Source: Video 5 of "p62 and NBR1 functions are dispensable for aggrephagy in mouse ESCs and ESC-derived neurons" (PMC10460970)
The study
The authors use CRISPR/Cas9 to tag endogenous p62 with mScarlet in mouse embryonic stem cells, then mutate p62 or knock out p62 or NBR1, and examine p62 particles and protein aggregate handling in the stem cells and in neurons derived from them.

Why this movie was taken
It shows live neurons at day 21 of differentiation carrying the F408V point mutation in the ubiquitin-associated (UBA) domain of p62, a domain that binds ubiquitinated cargo. Conditions are basal, with no inhibitor mentioned. mScarlet–p62 is called the red channel in the caption but appears magenta in the frames. Green is DAPGreen, a dye that fluoresces when incorporated into autophagosomes and lysosomes, added 1 h 30 min before imaging. Overlap appears white. Single panel, spinning disk microscope, 63x objective; 80 frames over 4 min in total (about 3 s apart if evenly spaced). Scale bar 20 µm. No clock is printed.

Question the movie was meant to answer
How do mutant p62 and DAPGreen signals distribute and behave over time in neuronal cell bodies and processes?

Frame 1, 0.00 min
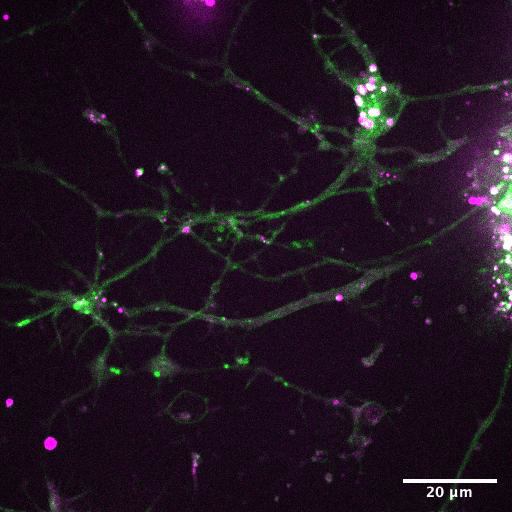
These are neurons derived from mouse stem cells, and the movie probes how they handle p62, a receptor that links cargo to autophagy. Normally p62 self-assembles through its PB1 domain, gathers ubiquitinated proteins through its UBA domain and binds LC3 on the forming autophagosome, so it is degraded along with its cargo. In other neurons, many autophagosomes form far out in axons and travel back toward the soma, meeting degradative lysosomes on the way. F408V should weaken ubiquitin binding, so the question is whether mutant p62 still forms particles, enters autophagic compartments and moves.

At this moment the compartments are strongly polarised toward the cell bodies. The upper neuron packs large bodies, roughly 1–2 µm across, beside its dark nucleus, and most carry both mScarlet–p62 and DAPGreen. Mutant p62 therefore seems to reach autophagosomes or lysosomes without normal ubiquitin binding, perhaps through LC3 or NBR1. Because mScarlet tolerates acid, some of these bodies may hold undegraded tag rather than intact p62.

The neurites show mostly faint, continuous DAPGreen, with scattered p62 particles and some DAPGreen-only spots, so the two markers coincide less there. Isolated p62-only bodies outside obvious processes may be debris. One frame cannot show which particles move.

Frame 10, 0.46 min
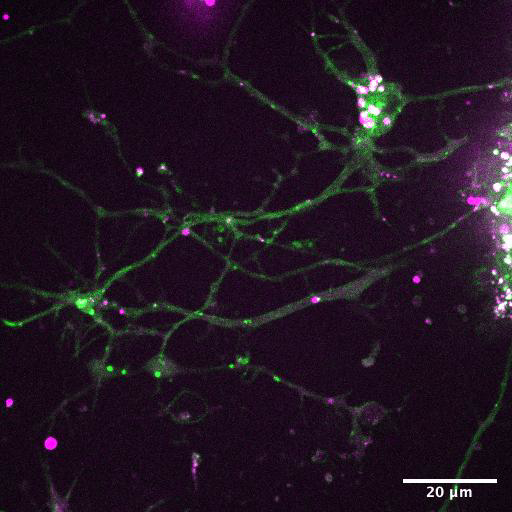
Mutant p62 particles can still be transported, and at least one travels inside or attached to an autophagic compartment. A bright particle in the thick, swollen process carries DAPGreen well above the process around it and above the p62-only bodies outside, so it is probably p62 in an autophagosome or lysosome. It creeps only about 2 µm over most of the interval, then runs about 3 µm along the process in roughly 3 s, about 1 µm/s. That speed and the stop-then-go pattern fit motor-driven movement on microtubules better than diffusion, although the swelling also changes shape, so process movement may contribute. At the end of this run its DAPGreen sits just behind its p62, as expected if the two channels are exposed in turn while it moves. The particle moves away from the broad end, but I cannot tell which soma owns this process, so dynein and kinesin both remain possible.

In the upper soma, the large double-labelled bodies only jostle and regroup beside the nucleus, as expected for a crowded, tethered pool. A row of small p62 particles next to that neuron's base stays put. DAPGreen-only compartments in the lower neurites shift by about 1–2 µm, and one elongated signal resolves into two separate spots, by separation or fission. The p62-only bodies outside processes mostly stay still or drift slightly, consistent with debris.

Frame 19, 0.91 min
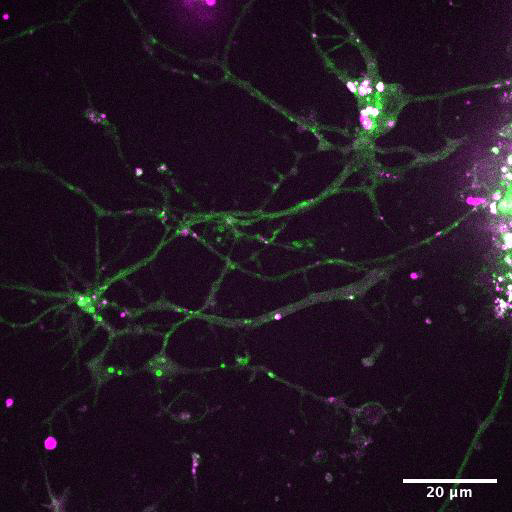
Mutant p62 keeps moving in long, interrupted runs, often together with DAPGreen. The double-labelled particle in the thick process travels about 9 µm further from the broad end, making a fast step, nearly pausing for about 12 s, then covering about 4 µm in 6 s. Such stop-and-go motion, with only a sub-micrometre slip back, makes motor transport along microtubules more convincing than shape change of the process. DAPGreen stays with it during the pause and at the end.

A DAPGreen-rich compartment with some p62 appears in the broad end and moves the same way. In the thin process beside the bright cell cluster, a p62 particle travels 8–10 µm away from the cluster and clearly carries DAPGreen. If that process belongs to a soma there, an autophagosome or lysosome with p62 is heading outward. In other neurons, nascent autophagosomes in distal axons move toward the soma (PMC5235353), so an outgoing lysosome or autolysosome is perhaps likelier. Ahead of it, a fainter p62 particle runs along the thin branch at a little over 2 µm/s, covering nearly 30 µm in 12 s if it is one particle. A small double-labelled carrier also leaves the left-hand neuron's side and moves about 8 µm toward the thick process.

In the upper soma, the double-labelled pool separates into two groups, one shifting toward the base of the upper processes, so these bodies are mobile rather than rigidly tethered.

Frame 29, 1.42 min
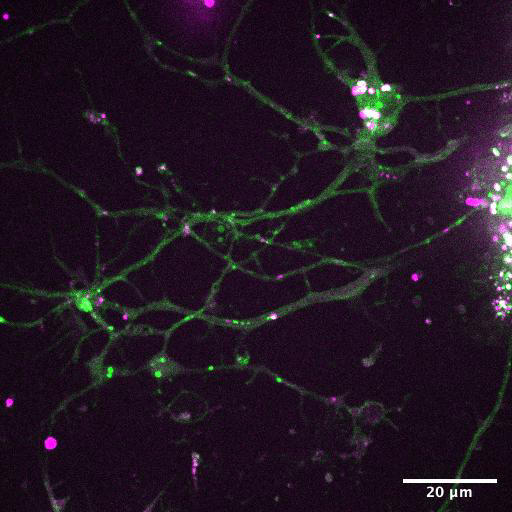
Mutant p62 can travel fast and far on an autophagic carrier. The p62 particle in the thin process keeps running away from the bright cell cluster into the thin branch, covering about 35 µm in 30 s and speeding from roughly 0.7 to a little over 2 µm/s. Such directed speed points to microtubule motors, so weakened ubiquitin binding evidently does not prevent long-range transport. DAPGreen accompanies it while it is slower, trailing by less than 1 µm because the channels are exposed in turn, and becomes hard to see only when it speeds up. It is therefore probably an autophagosome or lysosome rather than a p62-only carrier. A second p62 particle appears near the start of the same route.

In the thick process, the double-labelled particle creeps about 1 µm, then pauses for some 25 s. The smaller DAPGreen-rich carrier from the broad end appears to run up to it and, within a few seconds, a carrier with both markers runs back about 14 µm in 9 s. This is probably one carrier reversing at the parked particle, although two carriers cannot be excluded. Traffic here is therefore bidirectional, probably using both dynein and kinesin or microtubules of mixed polarity.

In the upper soma, a p62-rich body shifts about 2 µm toward the base, then partly returns. In the left-hand neuron, a DAPGreen-only body leaves the bright somatic mass and moves 3–4 µm out along a process base, so somatic compartments can also enter neurites.

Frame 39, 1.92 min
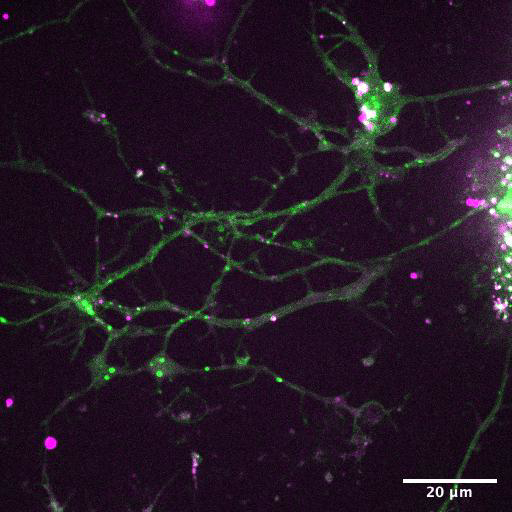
Mutant p62 carriers use the same fast route repeatedly. The second p62 particle follows the first away from the bright cell cluster and into the thinner branch, not the thick process, covering over 40 µm in about 21 s at roughly 1 to 2.7 µm/s. A fainter p62 particle follows in the same branch. DAPGreen on these is faint at best. At this speed the markers could be smeared apart, or the carrier may have formed before the dye was added, so I cannot identify it.

In the thick process, the double-labelled particle shifts 2–3 µm toward the broad end, then returns. It can therefore reverse, perhaps because opposing motors share the cargo. A smaller double-labelled compartment lingers in the broad end for about 20 s, wandering over a few micrometres, so carriers are held there too.

Beside the upper neuron's base, DAPGreen compartments spread about 8 µm outward along a process, while the small p62 particles next to them stay behind. Those p62 particles are thus probably separate structures, not cargo inside these compartments. The somatic double-labelled bodies only regroup locally.

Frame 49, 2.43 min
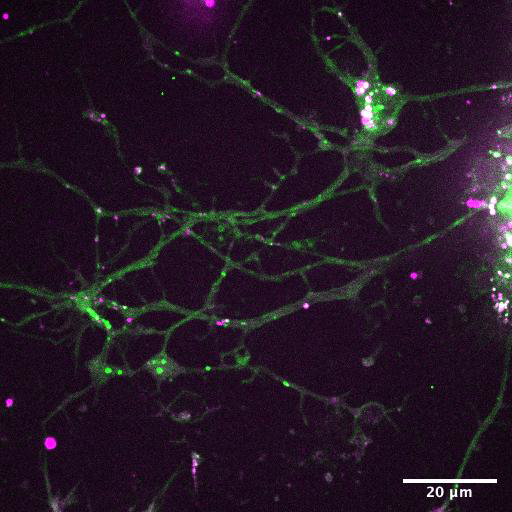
Opposing traffic in the thick process now shows that p62-carrying structures obey different motors or regulators at the same place and time. The double-labelled particle reverses its earlier run, creeping about 1.5 µm toward the broad end over 15 s, then covering about 5 µm more and nearly stopping. As it does so, a p62-rich particle enters from the broad end and runs the other way, about 25 µm in 15 s (1.6 µm/s). The two pass side by side and separate, both still bright, so they are two carriers rather than a split of one. In each, p62 leads and DAPGreen trails, in opposite directions, which is what channels exposed in turn would give; the newcomer therefore probably carries DAPGreen too. It ends beside a double-labelled compartment and a slower p62 particle, but proximity alone does not show fusion.

In the left-hand neuron, the bright DAPGreen mass moves out of the soma and stretches gradually into a 6–7 µm streak along a process base, without obvious p62. It reaches the DAPGreen body that had already travelled there. During the move it shows separate pieces, which favours several compartments in file over one tubulating lysosome, without excluding it. In the lower neurite a DAPGreen-only compartment begins a slow outward creep, and others shift only 1–2 µm. The upper soma's pool again only regroups.

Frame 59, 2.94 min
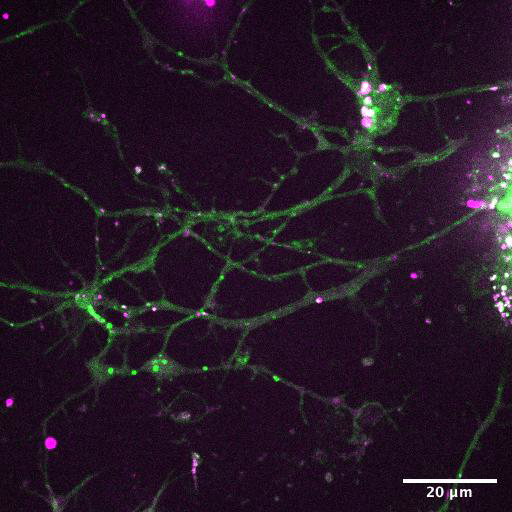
The p62-carrying structures keep up slow and fast transport side by side, and the meeting in the thick process was no lasting fusion. The fast p62 carrier runs on about 8 µm toward the left-hand neuron in 9 s, pauses for about 12 s, then steps on, ending some 14 µm closer to that neuron. When it slows, p62 and DAPGreen coincide on it, so it is probably an autophagosome or lysosome. The double-labelled compartment it stopped beside goes the other way, running about 8 µm toward the broad end, then reversing within seconds and coming back. The slower p62 particle that lay there stays for about 20 s, then advances about 4 µm toward the left-hand neuron. Three neighbours thus behave independently.

The double-labelled particle continues toward the broad end, creeping about 1.5 µm in 20 s, stepping about 1.3 µm within 3 s, then slowing. Brief motor engagement between tethered or opposed states would explain this.

A faint p62 spot lingers where the thin process from the bright cluster joins, so not every p62 structure on that route runs fast.

In the upper soma, the large DAPGreen-only body disperses or leaves focus, while p62-rich bodies shift locally. The left-hand neuron's DAPGreen streak persists with a beaded outline, which favours a tight file over compartments merely passing through.

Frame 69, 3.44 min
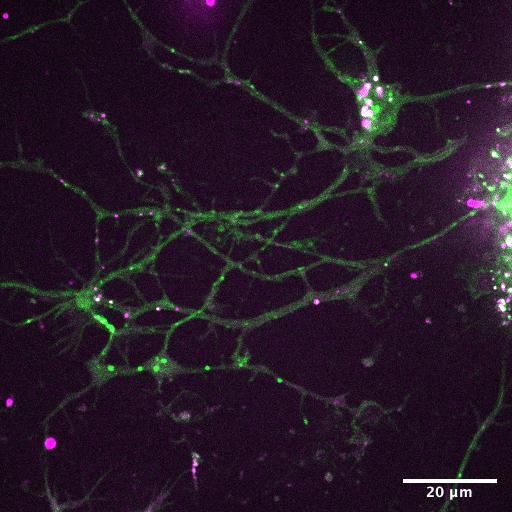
The carriers of mutant p62 switch between being held and being transported, and neighbouring stretches do so independently. In the thick process the double-labelled particle stalls for almost the whole 30 s, then slips about 0.6 µm back, away from the broad end, so its net run has ended for now; balanced opposing motors or tethering are both possible. Where the thin process joins, a small spot carrying both markers brightens or arrives and stays within about 1 µm, so this junction may be a place where carriers pause.

Nearer the left-hand neuron, transport continues. A double-labelled carrier that had been held runs about 8 µm toward that neuron in 6 s (1.4 µm/s), passing a p62 body at the neurite crossing, which itself then creeps about 5 µm the same way. The DAPGreen streak there shortens and now sits slightly farther from the soma, so it is not a fixed structure.

A DAPGreen-only compartment appears near the tip of a side branch of the lower neurite and shuttles about 1 µm without net travel, while another DAPGreen-only compartment keeps creeping outward along the main neurite, so slow and stalled states coexist there too. In the upper soma, a DAPGreen-only body is visible again, favouring focus change over dispersal earlier.

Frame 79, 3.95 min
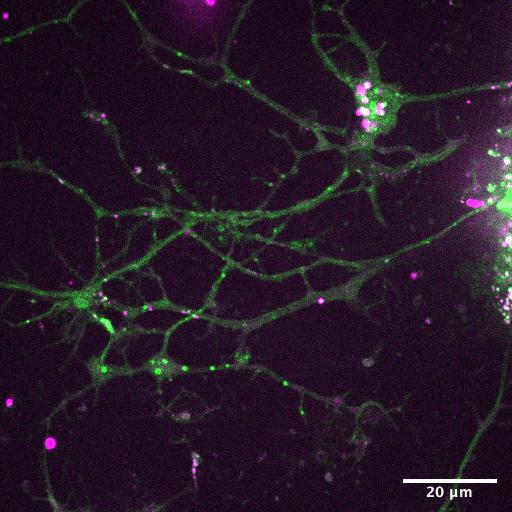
Held and moving carriers of mutant p62 still coexist. In the thick process a small double-labelled carrier appears beyond the parked particle and runs about 12 µm away from the broad end in 12 s (about 1 µm/s), so fast transport has not ended. The bright double-labelled particle, by contrast, slips about 1 µm toward the broad end in roughly 3 s, then stays within about 0.6 µm, as expected if motors briefly overcome a tether or each other. One stretch of process therefore offers usable tracks while its largest p62 cargo stays held. The spot at the thin-process junction keeps both markers and stays within about 1 µm, again making this a plausible pausing site.

In the upper soma, p62-rich bodies from the top of the pool appear to move about 3 µm within a few seconds to lie beside the DAPGreen-only body. This is still local motion, and contact does not show fusion.

The left-hand neuron's DAPGreen streak compacts into a shorter, thicker body with a thin tail toward the soma, fitting a deformable tubule or compartments bunching together. The side-branch compartment moves about 2 µm toward its base, mostly near the end.

Overall, mutant p62 still forms mobile particles and overlaps DAPGreen most strongly in the upper soma; normal efficiency cannot be judged from mutant neurons alone.

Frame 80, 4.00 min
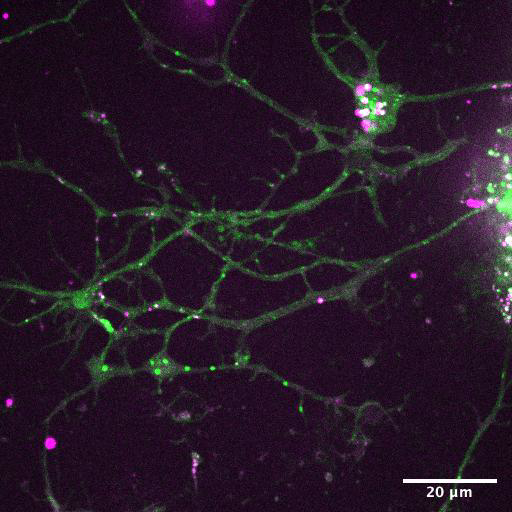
Short DAPGreen runs continue while most p62 bodies are held. In the process leading from the left-hand neuron to the thick process, a DAPGreen compartment appears to pass a p62 body, ending about 2.4 µm farther from the soma after 3 s (0.8 µm/s), while the p62 body barely moves. The simplest reading is two carriers passing on one route, only one with engaged motors. The mover now also carries p62 signal, so it may have picked up p62 or been double-labelled already, with sequential exposures separating its channels while it ran.

In the lower neurite, a small DAPGreen compartment travels about 2 µm to the edge of a swelling. The p62 body where the neurites cross stays put but now overlaps DAPGreen; a single frame does not show that it has entered an autophagic compartment.

The double-labelled particle in the thick process, the left-hand neuron's streak and the upper soma's pool are essentially unchanged, so they remain held to the end of the movie.

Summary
Neurons use p62 to gather ubiquitinated cargo and link it to LC3 on autophagosomes, while microtubule motors move autophagic compartments between neurites and the soma. Here, F408V p62 formed particles throughout. From 0.00 to 4.00 min, the upper neuron kept a pool of large bodies beside its nucleus, mostly positive for both p62 and DAPGreen, which regrouped over a few micrometres without leaving the soma. Neurites held sparser p62 particles and many DAPGreen-only compartments.

In the thick process, a particle carrying both markers from the start ran about 14 µm away from the broad end by 0.91 min. It reversed around 2 min and had moved some 11 µm back by 4.00 min. Between about 0.5 and 2 min, two bright p62 particles, and probably fainter ones, ran up to about 50 µm away from the bright cell cluster, at up to 2–2.7 µm/s. The first clearly carried DAPGreen while slow. Around 2.3 min two carriers passed in opposite directions in the thick process and separated. The bright particle was then mostly held from about 3 min, but smaller carriers kept running near it and near the left-hand neuron. Motor-driven transport alternating with tethering or motor competition best explains this.

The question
Mutant p62 and DAPGreen coincide most strongly in the upper soma, where double-labelled compartments stay clustered (0.00, 2.43 and 4.00 min). The left-hand soma instead starts with a DAPGreen-bright mass holding little obvious p62. In neurites the two overlap partly: several mobile p62 particles carry DAPGreen, some show little, and many DAPGreen compartments lack p62. Overlap in moving particles is underestimated, because p62 runs ahead of DAPGreen in both directions of travel, as expected from sequential exposures. Neurite structures range from static to fast and can reverse (compare the thick process at 0.91, 2.43 and 4.00 min). The movie answers the descriptive question clearly for location and for the brighter carriers; crowded particles near the left-hand neuron remain uncertain. It cannot show whether F408V changes particle formation, transport or degradation. Wild-type neurons in the study's companion movies also show clustered double-labelled somatic bodies and fast neurite runs, so these behaviours are not peculiar to the mutant, but there is no flux measurement, and overlap does not prove enclosure.

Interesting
1. Some autophagic carriers with p62 apparently travel outward (0.46–1.92 min). If the thin process belongs to the bright cluster, this is opposite to the retrograde movement reported for nascent axonal autophagosomes (PMC5235353), so they may be lysosomes or autolysosomes. I am confident of directed motion and of DAPGreen on the first particle, but unsure of the second and of process polarity. Simultaneous two-channel imaging with LC3, LAMP1 and RAB7 markers, plus an axon marker, would test this.

2. The bright DAPGreen mass in the left-hand soma moves into a process as a streak without obvious p62 by 2.43 min and is compact by 4.00 min. A separate body had gone ahead of it, and the streak looks beaded, so bunched compartments seem likelier than one tubulating lysosome. I am confident of the movement and shape change but not of the cause. Super-resolution LAMP1 imaging and correlative electron microscopy would distinguish these.

3. Small p62 particles beside the upper neuron's base, distinct at 0.00 and 0.91 min, fade gradually and are faint by 3.44 and 4.00 min. A p62 spot nearby brightens over the same time, so uniform bleaching does not explain the fading; focus drift is at least as likely as dispersal or turnover, and my confidence is low. Z-stacks, repeated with bafilomycin and in wild-type neurons, would test this.

